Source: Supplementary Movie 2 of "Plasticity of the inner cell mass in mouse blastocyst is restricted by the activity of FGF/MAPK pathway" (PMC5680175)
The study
The authors remove the outer layer (trophectoderm) of mouse blastocysts by immunosurgery, culture the remaining inner cell mass (ICM) alone, and test which lineages its cells can form (trophectoderm, epiblast or primitive endoderm) at successive stages.

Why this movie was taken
It shows one ICM isolated from an E4.5 blastocyst (more than 80 cells; collected at E3.5 and cultured for 24 h) and then kept in culture. A companion movie shows an E3.5 ICM. The embryo carries the Pdgfrα-H2B-GFP reporter: green is GFP-tagged histone in cells expressing Pdgfrα, used as a primitive endoderm marker. Grey is transmitted light, showing the whole ICM. Single panel, confocal. The methods give one image set every 20 min, with optical sections 2.5 µm apart, and the paper shows 24 h of culture; 41 frames at 20 min would be only about 13 h, so the exact time span of this file is unsure. It is also unsure whether frames are single sections. No clock or scale bar is seen.

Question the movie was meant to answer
Where are the reporter-expressing cells in the isolated ICM, and do their position, signal or number change during culture?

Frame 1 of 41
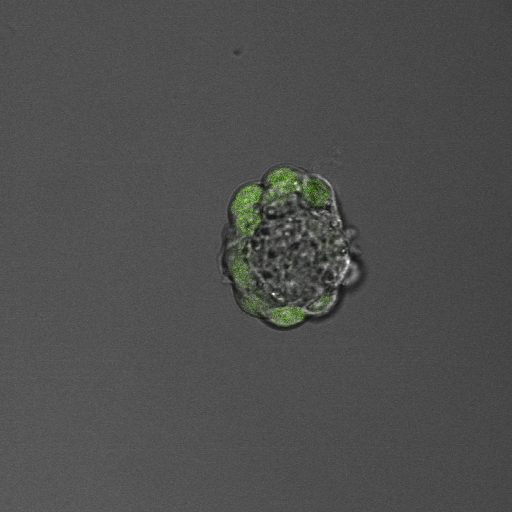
This inner cell mass has already partitioned its two lineages: Pdgfrα-expressing cells, presumably primitive endoderm, lie at the surface around a reporter-negative core that is probably epiblast. In the intact blastocyst, epiblast precursors secrete FGF4, and FGF receptor–ERK signalling pushes neighbours toward primitive endoderm. The two types first arise intermingled, then sort until primitive endoderm forms an epithelium facing the blastocoel, while trophectoderm covers the epiblast's other side. Immunosurgery has removed that trophectoderm, so epiblast cells can be left on an exposed surface. The culture tests whether they remake an outer layer, are covered by spreading primitive endoderm, or stay exposed.

Here roughly eight or nine H2B-GFP nuclei form an incomplete rim, some in rounded, bulging cells and others in flatter ones, while the compact interior carries almost no signal. One flank lacks clear reporter nuclei; it may be the face that lay against the polar trophectoderm, although positive cells could sit outside this optical plane. Small blebs there are probably remains of lysed trophectoderm. Nuclear brightness varies, which could reflect differing Pdgfrα expression or depth. Because histone-bound GFP is long-lived, a nucleus could stay bright after the promoter shuts down, so new signal will be easier to interpret than persistence.

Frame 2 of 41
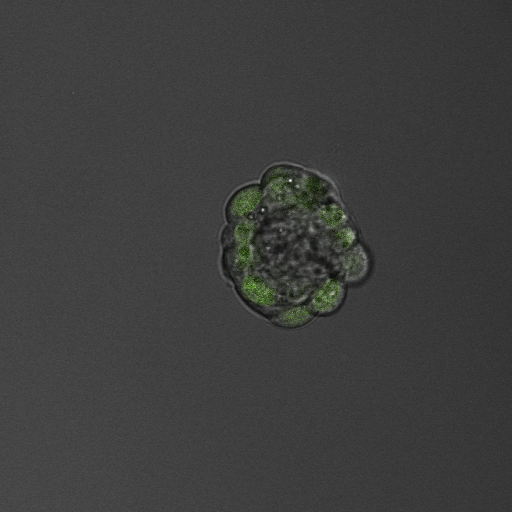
Primitive endoderm now appears to extend around most of this inner cell mass, including the flank I had suggested might be bare. Two H2B-GFP nuclei are distinct there, next to a rounded, bulging cell with weak signal, so I correct the earlier note: that flank is not reporter-free, and at least one "bleb" is probably a cell rather than trophectoderm remains.

These cells probably did not just switch on Pdgfrα. Transcription, translation and GFP maturation would struggle to produce such nuclei within one interval, if it is about 20 min. More likely they came into the optical plane through a focus shift, slight turning of the tissue or local cell movement. The interior stays almost reporter-negative, which supports a lineage partition that was already in place. Positive nuclei on other flanks look dimmer, but transmitted light also darkened and the plane seems different, so this does not show falling expression.

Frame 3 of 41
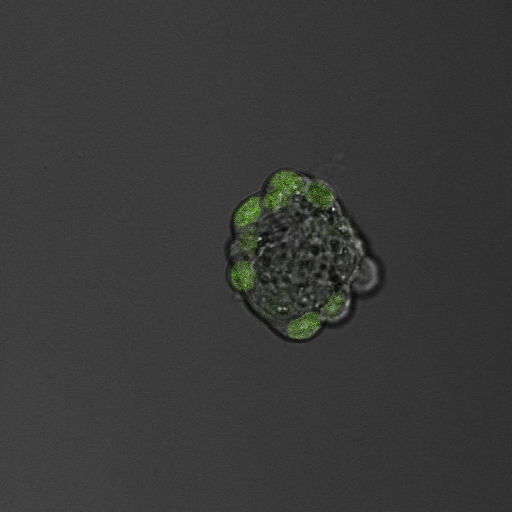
Primitive endoderm still forms the outer layer of this inner cell mass, but its cover looks patchy rather than nearly complete. About seven or eight H2B-GFP nuclei lie in a rim, while the compact core remains almost reporter-negative, so there is no sign that core cells are switching on Pdgfrα.

The flank where two positive nuclei appeared last time now shows only faint traces, and its protruding body has little or no nuclear signal. Promoter shutdown could not clear stable histone-bound GFP this fast, so those nuclei have more likely left the optical plane as the tissue or focus shifted. That tempers my last note: some primitive endoderm reaches this flank, but reporter-negative cells may also be exposed there, and the protrusion could be a cell or a bleb.

Nuclei in the bulging cells opposite look brighter, probably because they are better focused. I see no clear mitotic figure, so the altered count is not evidence of division.

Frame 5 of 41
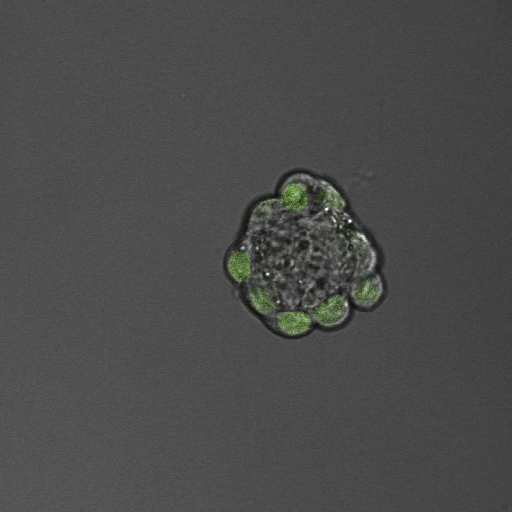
The protrusion on the once-doubtful flank is probably a primitive endoderm cell: its rounded body, which looked empty two intervals ago, now encloses an H2B-GFP nucleus. That settles my "cell or bleb" question in favour of a cell, assuming this is the same body. It also shows that an empty profile in one plane is weak evidence that reporter-negative cells are exposed.

The Pdgfrα promoter probably did not switch on here. As this nucleus and one on the opposite lower flank became clear, a bright nucleus across the tissue faded to a trace, as expected if the tissue turned slightly or the focal plane moved through a stable outer layer. About seven clear nuclei still lie at the surface. The core is far dimmer but not empty: several faint, nucleus-shaped profiles there reach about a tenth to a sixth of the brightness of surface nuclei. They could be epiblast nuclei with weak or leftover reporter, since histone-bound GFP is long-lived, or primitive endoderm nuclei above or below this plane.

Several outer cells still bulge rather than flatten, with deep clefts between them. Their cortical tension probably outweighs adhesion to neighbours, so this layer does not yet look like a smooth, spread epithelium.

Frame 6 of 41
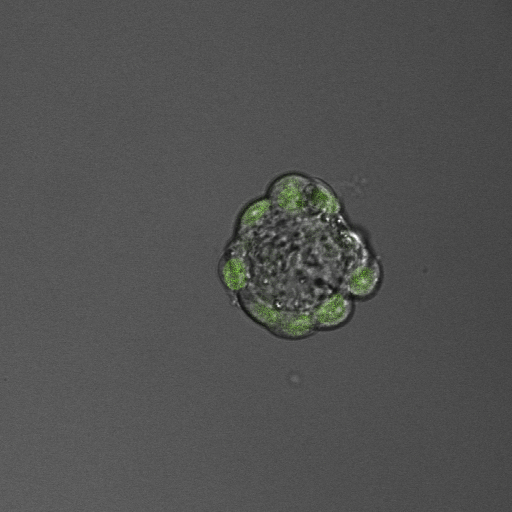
Primitive endoderm occupies nearly the whole perimeter of this inner cell mass in the current plane, with about eight H2B-GFP nuclei in a ring around a core that remains almost reporter-negative. The added nucleus lies in a cell profile that already held a faint trace last time. It has therefore probably come into focus, rather than reflecting a division or a newly active Pdgfrα promoter. Its flattened shape, with the long axis along the surface, fits a cell stretched over the core.

One stretch still lacks a clear nucleus, beside refractile granules that could be debris from lysed or dying cells. Epiblast may be exposed there, or a thin primitive endoderm cell may cover it with its nucleus out of plane. The rounded cell bordering this gap, a knob one interval ago, now has a broader profile seated against the core. It may be starting to spread as adhesion gains on cortical tension, but a different section through it would look similar.

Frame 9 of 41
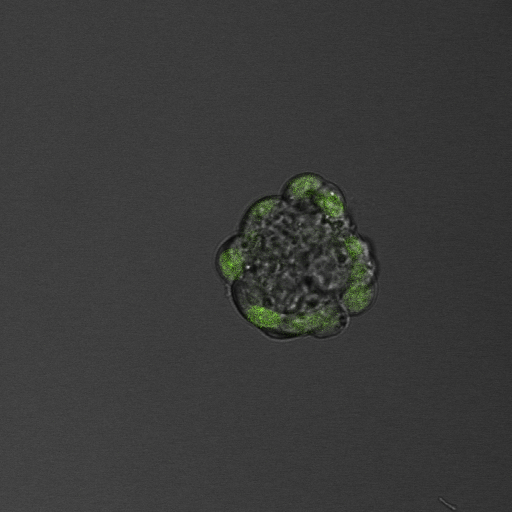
Primitive endoderm also lines the flank I had thought might expose epiblast: two small H2B-GFP nuclei now lie beneath its refractile border, next to the rounded cell's nucleus. The "thin cell with its nucleus out of plane" reading therefore fits better than bare epiblast. About nine positive nuclei now ring a core that is still almost reporter-negative, so the lineage partition is holding.

The small paired nuclei could be sisters, but I saw no condensed chromosomes or separating plates. Nuclei on the opposite flank faded and returned over the same interval, so a shifting section through a stable layer explains the new ones more simply than division or new Pdgfrα expression.

The rounded cell stayed domed, with a deep cleft on one side, which weakens my suggestion that it was spreading. Its neighbour across the cleft has gained dark granules or vacuoles. These could be endocytic vacuoles, common in primitive endoderm, or early damage, but its nucleus is not clearly fragmented.

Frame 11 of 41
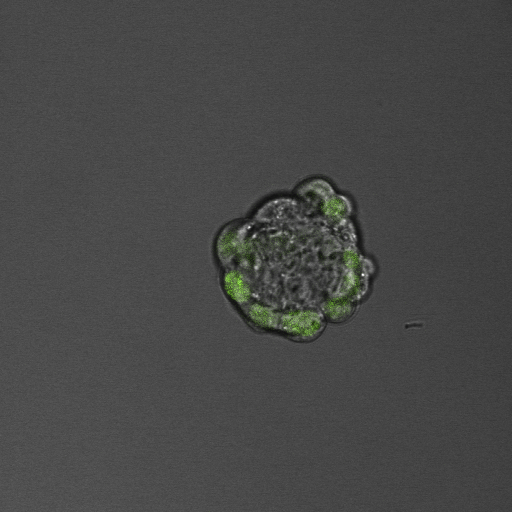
Primitive endoderm is holding its place while the whole inner cell mass turns: H2B-GFP nuclei along the lower half move clockwise together, by about 10° in the last interval, keeping their order around the core, so cells do not seem to be trading neighbours. Passive rotation of a loose tissue in medium explains this more simply than collective migration. The dim, stretched signal beside the rounded cell now resolves into two nuclei with a cell border between them. They probably belong to neighbours that overlapped in the earlier section, since I see no mitosis.

On the opposite side, two adjacent outer cells lost clear nuclear signal while keeping intact, domed outlines. Stable histone-bound GFP should not vanish so quickly, so their nuclei have probably tilted out of plane. The faint signal over the core partly resolves into nucleus-shaped patches, up to about a fifth as bright as surface nuclei. Weak or leftover reporter in epiblast nuclei would explain this as well as primitive endoderm above or below the plane.

The granular cell now shows fewer granules and a large, intact nucleus, which weakens my suggestion of early damage. The rounded cell still meets it at a cleft, so the layer remains uneven.

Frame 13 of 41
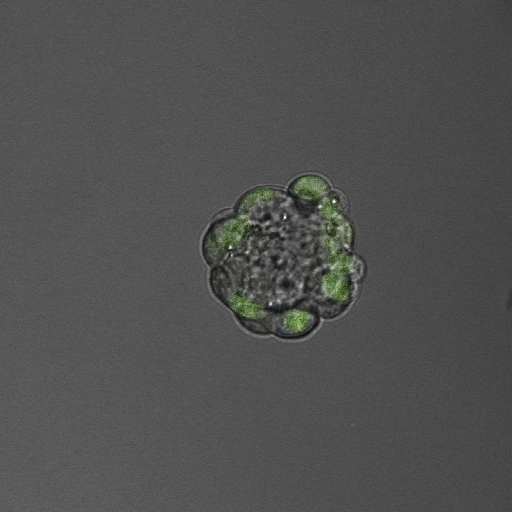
Primitive endoderm now appears to enclose almost the whole inner cell mass in this plane, including the domed cells on the upper flank that had looked empty. One of them now shows a flattened H2B-GFP nucleus against its outer surface, and the knob beside it shows a large rounded one. This supports my reading that nuclei there lay out of plane. The reverse happened on the left flank, where a bright nucleus disappeared from a cell that still looks intact, and on the lower right, where the rounded cell across the cleft kept its outline but now looks empty at its outer part. The edge contrast of the whole tissue also flipped. A new focal level therefore explains these changes better than promoter switching or division.

About nine or ten nuclei, some overlapping, lie in the outer layer. The core is still almost negative. Its faint patches faded along with the change of focus, as expected if either weakly labelled core nuclei or overlying primitive endoderm left the plane, so this does not tell them apart.

The main clefts have barely moved, so the turning has paused. Cells still bulge between these clefts, showing that the layer has not smoothed.

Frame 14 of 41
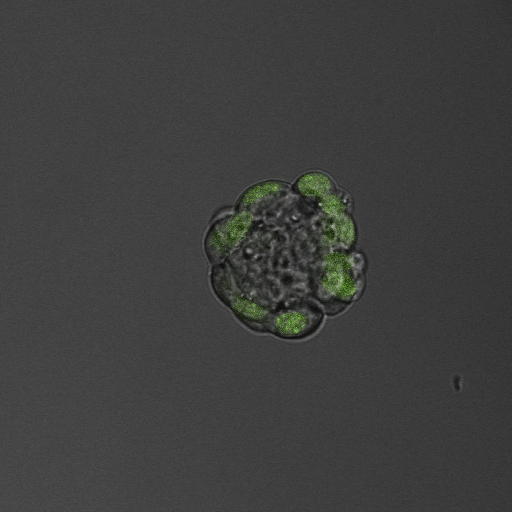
Primitive endoderm keeps its place around the reporter-negative core, and this interval brings little real change. The same H2B-GFP nuclei sit in the same order, and the main clefts remain, so I see no neighbour exchange, inward movement or further turning.

On the right flank, the continuous band of signal now resolves into separate nuclei: a chain running down from the knob, then a cluster of two or probably three overlapping ones. They most likely belong to crowded cells lying at slightly different depths. None shows condensed chromosomes or separating plates, so I would not call this division. Small dark, signal-free spots beside the chain persist from the last frame and fit vacuoles in primitive endoderm, though nucleoli are possible for those within nuclei.

Nuclei look brighter almost everywhere as the transmitted light darkens, which argues against a coordinated rise in Pdgfrα expression. The left-flank cell stays nearly empty but intact, still consistent with a nucleus out of plane.

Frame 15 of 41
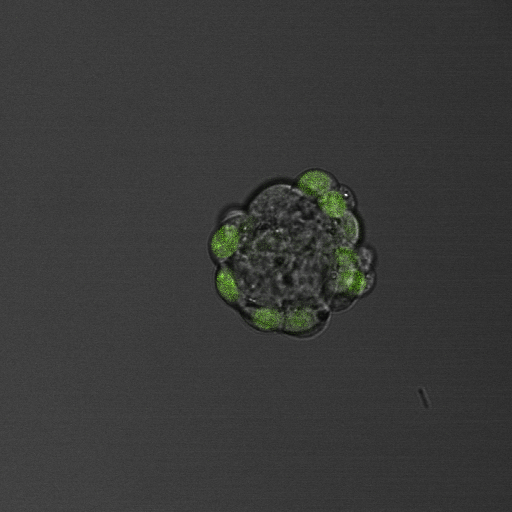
Primitive endoderm also occupies the left flank: the cell I had read as holding its nucleus out of plane now shows a compact, bright H2B-GFP nucleus against its outer surface, which supports that reading. The neighbour above it also shows one sharp nucleus, where two hazier patches lay before.

The opposite happened in the large domed profile beside the knob, whose flattened nucleus has vanished although the dome is intact. Promoter shutdown could not clear stable histone-bound GFP in one interval, and edge contrast flipped again, so a different level through the same layer is the simplest explanation. The dome's granular contents now merge with the core, so epiblast may reach close to the surface at this level, but a thin primitive endoderm cover cannot be excluded.

Eight clear nuclei and one weak one remain peripheral. Faint central patches have returned with the new focus, so weakly labelled core nuclei and primitive endoderm above or below the core both remain possible. The two lowest nuclei sit closer together, but both were present before, so this is not division.

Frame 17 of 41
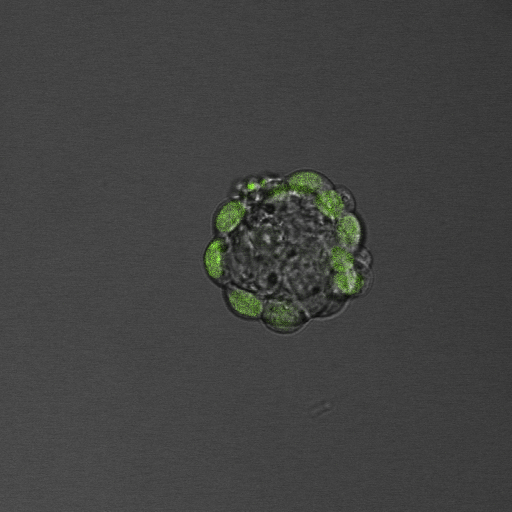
One primitive endoderm cell appears to be dying at the surface. Where the large dome bulged, H2B-GFP chromatin first appeared as one compact, unusually bright mass, then as small bright pieces among refractile blebs. Condensation alone could have meant mitosis, but scattered fragments without two daughter nuclei fit apoptosis better. The brightness reflects packed histone, not rising Pdgfrα expression. A dying cell coming into the plane remains possible. In blastocysts, PDGF signalling supports primitive endoderm survival, but this death could equally follow isolation or imaging stress.

The neighbours remain healthy-looking: about nine clear nuclei line the rim, and a flattened, weaker one lies beside the fragments, perhaps covering the core there. Cells on the left and lower sides shifted clockwise while the right flank barely moved, so this is not simple rigid turning. They may be closing in as the dome collapses, though a changed plane could contribute. This weakens my suggestion that epiblast was exposed at the dome. The core stays almost reporter-negative.

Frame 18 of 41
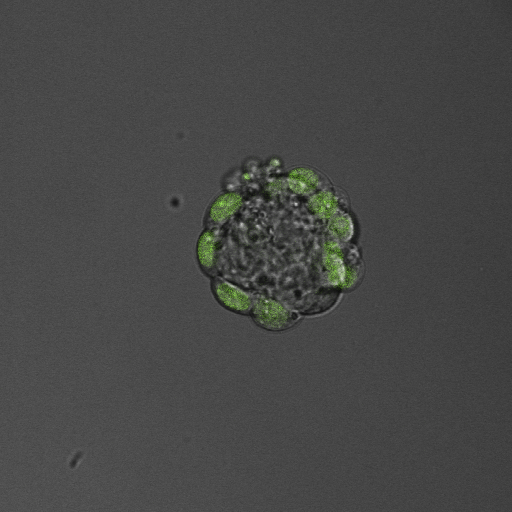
The dead primitive endoderm cell is breaking into separate bodies that bulge outward, which strengthens the apoptosis reading. Its H2B-GFP chromatin remains in two small bright pieces, now farther apart, each apparently in its own bleb, and no daughter nuclei have formed. The remains seem to be shed toward the medium. In intact blastocysts, over 20% of apoptotic cells are engulfed by neighbours and about a tenth are extruded [PMC8085119], but I see no labelled fragments inside neighbours here.

The surviving primitive endoderm is not closing the gap further: the nuclei bordering it are about a tenth farther apart than last time, with the weak nucleus still between them. Nuclei around the rim now shift together as a slight clockwise turn plus drift. Such a turn cannot explain the earlier approach of the two bordering nuclei, whose spacing fell by roughly a fifth to a third as the dome collapsed. Neighbours therefore probably moved in at that moment and then stopped, although a changed section could contribute.

The smooth cell at the lower right still lacks nuclear signal. The same stretch of surface, beside the same cleft, held an H2B-GFP nucleus before the section changed, so its nucleus most likely lies out of plane. The core remains almost negative.

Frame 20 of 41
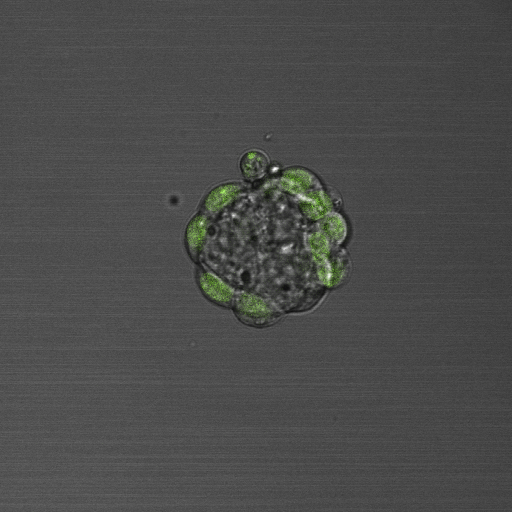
The dead primitive endoderm cell has been pushed off the surface. Its remains now form one rounded body perched outside the layer on a narrow contact, with H2B-GFP chromatin as a bright patch plus scattered specks, and a small refractile bleb beside it. My last note had the cell separating into several bodies. Most of it now looks like one corpse, so those blebs probably retracted, merged in projection or left the plane.

Neighbouring primitive endoderm may be closing beneath it. The cell on one side has a longer, flatter nucleus and a smooth outline that reaches the corpse's base, while the weak nucleus stays on the other side. The bordering nuclei are only slightly closer, so spreading cytoplasm would explain this better than migration, although a focal change could mimic it. In other epithelia, neighbours use actomyosin to seal under an extruded cell, but that is untested here.

About nine clear nuclei keep their order. The core remains almost reporter-negative, so no core cell is visibly replacing the loss.

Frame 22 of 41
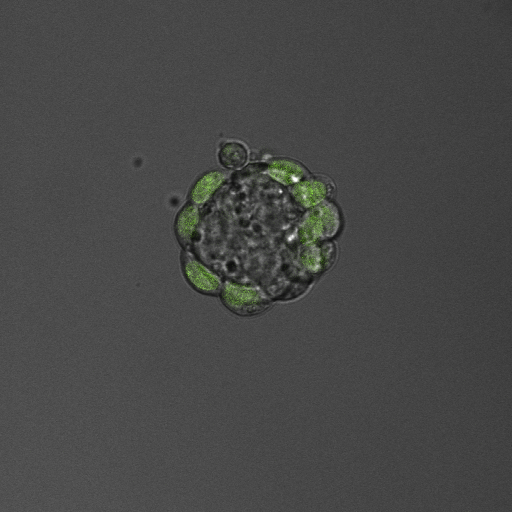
The dead primitive endoderm cell is losing its labelled chromatin while still tethered to the surface. The bright H2B-GFP patch had already gone one interval in, leaving only faint specks in a body of almost unchanged outline. Nucleases, acidification or leakage could explain this, but a small fragment slipping out of plane is equally likely. The corpse also slid toward its left-hand neighbour more than the general drift carried the tissue, so its attachment is probably weak.

The gap underneath is not closing by converging neighbours, because the flanking nuclei stay about as far apart. A smooth outline runs between them over dark, granular material, so thin primitive endoderm cytoplasm may cover it. The weak nucleus there is no longer visible, however, so exposed epiblast remains possible.

About nine H2B-GFP nuclei keep their order, two overlapping on the right flank. The smooth lower-right cell still shows no nuclear signal, but a labelled nucleus lay at this stretch of surface earlier, so a nucleus out of plane remains more likely than a reporter-negative cell. The core remains negative.

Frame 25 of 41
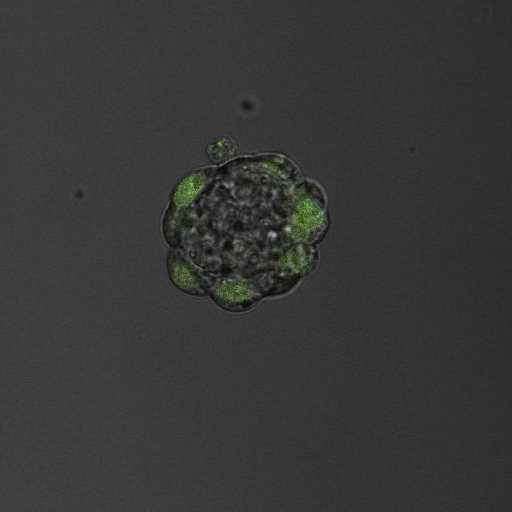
The dead primitive endoderm cell has probably burst. One interval in, its smooth round body gave way to a swollen, pale ghost filled with diffuse H2B-GFP; next it was a shrunken granular remnant with most of the signal gone. The neighbours stayed sharp as this happened, so rupture of the membrane, as in late apoptosis outside phagocytes, fits better than a change of focus. An H2B-GFP speck is bright in the remnant again, so I correct my last note: at least some labelled chromatin was out of plane, not degraded.

Primitive endoderm probably now covers the site by spreading rather than by gathering more neighbours. The nuclei on either side are no closer, yet the right-hand neighbour has a long, smooth outline reaching the corpse's base, with its nucleus thin and flattened beneath it. That fits cytoplasm stretching over the core, though a changed section could exaggerate it, and a reporter-negative cell could also fill the space.

A left-flank nucleus faded steadily inside an intact cell, and right-flank nuclei now overlap, both consistent with a shifting section. The smooth lower-right cell stayed without clear nuclear signal, but since a labelled nucleus was there earlier, this is weak evidence for a reporter-negative surface cell. The core remains almost negative.

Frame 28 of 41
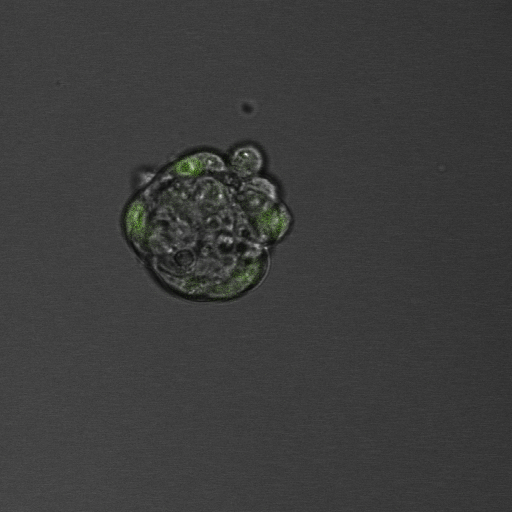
Primitive endoderm covers the site of the first death: one interval in, a faint H2B-GFP nucleus reappeared just under the old corpse, and it then came into focus as a bright, ordinary nucleus at the surface beside the former gap. This makes exposed epiblast there unlikely. Along the left and lower flanks, the layer is probably flattening as well. Clefts faded stepwise until one smooth contour remained, with nuclei lying thin along it. Adhesion and spreading gaining on cortical tension would stretch domed cells like this; a grazing section could exaggerate the effect. The edge contrast and focus of the old corpse changed too, so having about five clear nuclei, after nine one interval in, is not evidence of loss.

On the upper right, a cell that held a bright nucleus became a knob, then a near-sphere on a narrow base, its signal reduced to faint haze and a refractile speck. It may be extruding, perhaps as a second death, but no fragmented chromatin confirms this and its nucleus may lie out of plane.

A round vacuole or enclosed body now shows inside the lower left, and dark vacuoles on the right; engulfed debris is possible. The core shows a few faint nucleus-shaped patches, at most about a fifth as bright as surface nuclei, but no clear positive nuclei.

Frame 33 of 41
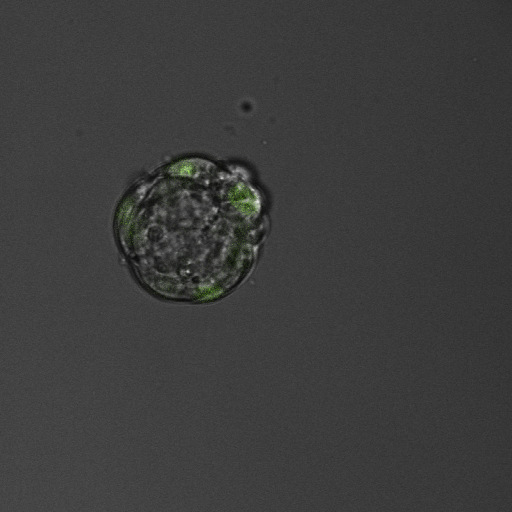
Primitive endoderm is settling into a smoother, epithelium-like shell around the core. The cleft below the domed cell on the right flank became shallow as the outline rounded, and a sharp boundary now separates much of the outer layer from the core. Stronger adhesion and spreading would produce this; primitive endoderm also normally lays down basement membrane at this interface, though none is labelled here.

The domed cell's round H2B-GFP nucleus moved steadily toward the upper nucleus, which barely moved. That suggests local movement or compaction rather than rigid turning, although depth could contribute. The bright line now crossing this nucleus may be a cell border or overlap, since no condensed chromosomes show division.

The sphere beside it stayed attached, unfragmented and without clear nuclear signal, then became a low, blurred cap. This weakens my suggestion of a second death, but resettling and leaving focus look alike. About four clear nuclei remain, with fainter signal between them, and shifting focus prevents calling this cell loss. The core still holds no clear positive nuclei.

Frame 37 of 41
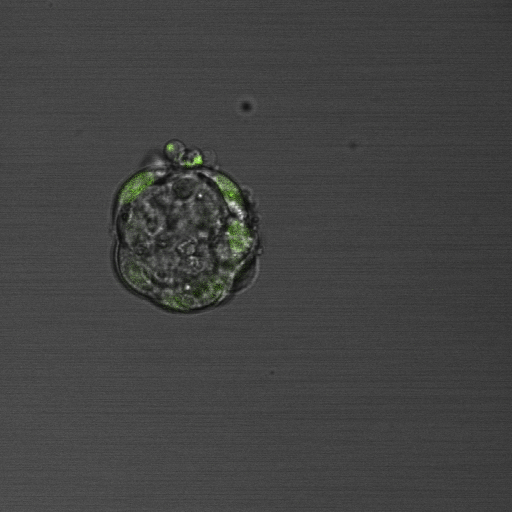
A second primitive endoderm cell has probably died and been expelled from the upper surface. An intact H2B-GFP nucleus sat there one interval in; next came a dim patch with one intensely bright speck and blebs outside, and now separate bodies hold compact chromatin. This sequence fits apoptotic condensation, fragmentation and extrusion. The old corpse could instead have returned to focus while the healthy nucleus left it, but blurred debris beside the new bodies may be that corpse.

The surviving nuclei moved clockwise in the same order, so most of their displacement is whole-tissue turning. Those flanking the remains have not drawn together, but a thin continuous outline runs beneath, so spreading cytoplasm may already seal the site. The formerly domed cell has a narrower nucleus and a flatter profile, consistent with further epithelial flattening, although turning changes the section.

About seven nuclei are again discernible, confirming that the earlier low count was not wholesale cell loss. The core still lacks clear positive nuclei, so no visible replacement comes from it.

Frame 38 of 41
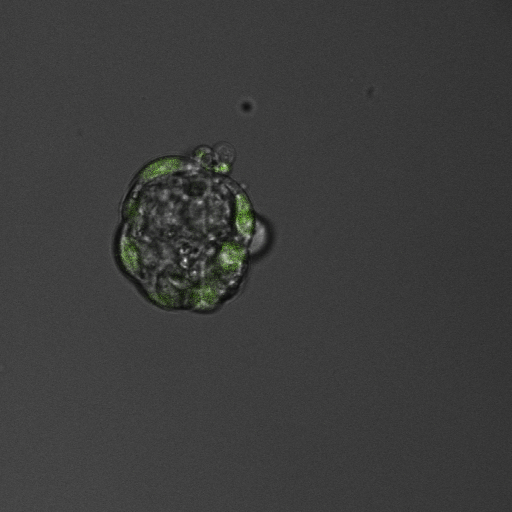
Primitive endoderm is turning with its core as one unit. The H2B-GFP nuclei shifted clockwise by roughly 10–30° in unchanged order, and a dark, vacuole-like body just inside the upper core moved the same way, so the shell is probably not sliding over the epiblast-like core. Passive rolling explains this better than collective migration.

The apoptotic remains travelled with the tissue, so they are still attached. Their chromatin looks weaker and one bleb appears empty, from either leakage or a changed section. A continuous outline still passes beneath, with no nucleus there, consistent with thin primitive endoderm cytoplasm sealing the site.

Flattened nuclei on the upper flanks fit a stretched epithelium, but the lower cells remain rounded with a shallow cleft, so smoothing is uneven. A signal-free refractile dome on the right flank could be a bleb or a cell at another depth; I would not call it a third death. About seven nuclei are visible, including a faint one on the left, and the core stays nearly negative.

